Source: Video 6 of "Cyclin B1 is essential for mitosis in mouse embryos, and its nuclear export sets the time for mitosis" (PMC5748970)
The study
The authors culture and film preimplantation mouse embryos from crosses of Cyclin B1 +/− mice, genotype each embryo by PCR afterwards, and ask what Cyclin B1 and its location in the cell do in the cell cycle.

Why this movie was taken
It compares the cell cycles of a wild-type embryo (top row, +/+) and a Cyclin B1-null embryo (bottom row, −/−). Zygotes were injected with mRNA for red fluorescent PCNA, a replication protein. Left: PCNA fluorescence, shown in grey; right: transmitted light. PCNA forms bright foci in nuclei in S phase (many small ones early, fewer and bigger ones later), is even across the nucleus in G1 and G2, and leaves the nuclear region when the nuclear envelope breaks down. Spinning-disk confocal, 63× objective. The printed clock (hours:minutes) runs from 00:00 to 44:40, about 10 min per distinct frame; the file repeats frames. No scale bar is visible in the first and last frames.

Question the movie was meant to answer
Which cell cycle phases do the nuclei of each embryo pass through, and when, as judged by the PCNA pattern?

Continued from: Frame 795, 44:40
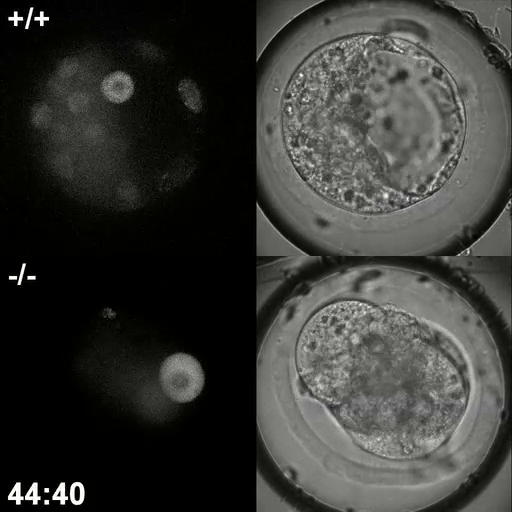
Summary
Each blastomere imports PCNA into its nucleus, loads it onto replicating DNA, and releases it into the cytoplasm when Cdk1 triggers envelope breakdown. In the wild type this cycle repeats. The embryo reaches four cells by 01:00 and replicates with foci until about 08:30. Its envelopes break down between 09:40 and 11:00 and its cells cleave between about 10:30 and 11:40. It compacts between about 13:40 and 16:00, and enters its eight-cell mitoses between about 18:50 and 23:40. A longer, asynchronous round of replication follows, and a blastocyst cavity opens from about 41:10.

The null embryo's two blastomeres break down their envelopes by 01:30 and 03:00 and each divides about 50 minutes later, as in the wild type, giving four cells by 03:50, probably on maternal Cyclin B1. They replicate, and the two clearest nuclei lose their foci by 11:50 and 12:10. Then they stop: all four nuclei stay intact and even, although the cells flatten together. One nucleus is lost between 39:20 and 39:30 without visible division and leaves PCNA fragments. At 44:40 one large nucleus is clearly intact, and no cavity has formed.

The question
The wild-type embryo passes repeatedly through G1, S, G2 and mitosis, with about two to two and a half hours from the last focus to envelope breakdown at the four- and eight-cell stages. The null embryo completes two-cell mitosis, then four-cell G1 and S, and arrests in G2. The contrast is clear at 17:20, when wild-type nuclei carry the next cycle's foci and null nuclei are even, and at 32:10, with four null nuclei still unbroken. The null arrest is answered clearly for these two embryos, with G2 inferred from the order of patterns. Exact phase lengths are answered only partly: G1 and G2 look alike, overlap and defocus hide nuclei, the clock skips from 21:00 to 21:40, and late null events (39:30–44:40) are ambiguous. Maternal Cyclin B1 depletion is not measured, and one embryo per genotype shows no variability.

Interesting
1. Arrested null nuclei enlarge within undivided cells. The clearest one gains about a third in cross-section between 12:00 and 21:00, then changes little until the mid-30s. Import probably continues while mitosis, which would reset nuclear size, never comes. I am fairly confident of the growth, less so of its cause, since focus also varies. Measure nuclear volumes in z-stacks, also in wild-type embryos held in G2 by a Cdk1 inhibitor, and quantify DNA to exclude hidden re-replication.

2. Null blastomeres flatten together with only four cells, as the wild type compacts. Adhesion may follow a developmental timer rather than division count. Myosin-mutant embryos that fail cytokinesis also keep developmental timing, and even single-celled ones accumulate fluid (PMC8096435), so low cell number alone may not explain why the null forms no cavity. Confidence is moderate, since clefts later reopen and filming stops about three hours after the wild-type cavity appears. Image E-cadherin, phosphorylated myosin and polarity markers in nulls and in division-blocked wild-type embryos.

3. One null cell loses its nucleus after about 27 hours in G2, rounds more than an hour later without dividing, and then holds a shrinking PCNA cluster. It could be late, failed mitosis driven by other cyclins, or death; the late rounding is unlike wild-type mitosis. Confidence in either is low. Film histone and tubulin with a Cdk1 activity sensor and a caspase reporter, and test whether depleting Cyclin B2 or A2 prevents it.

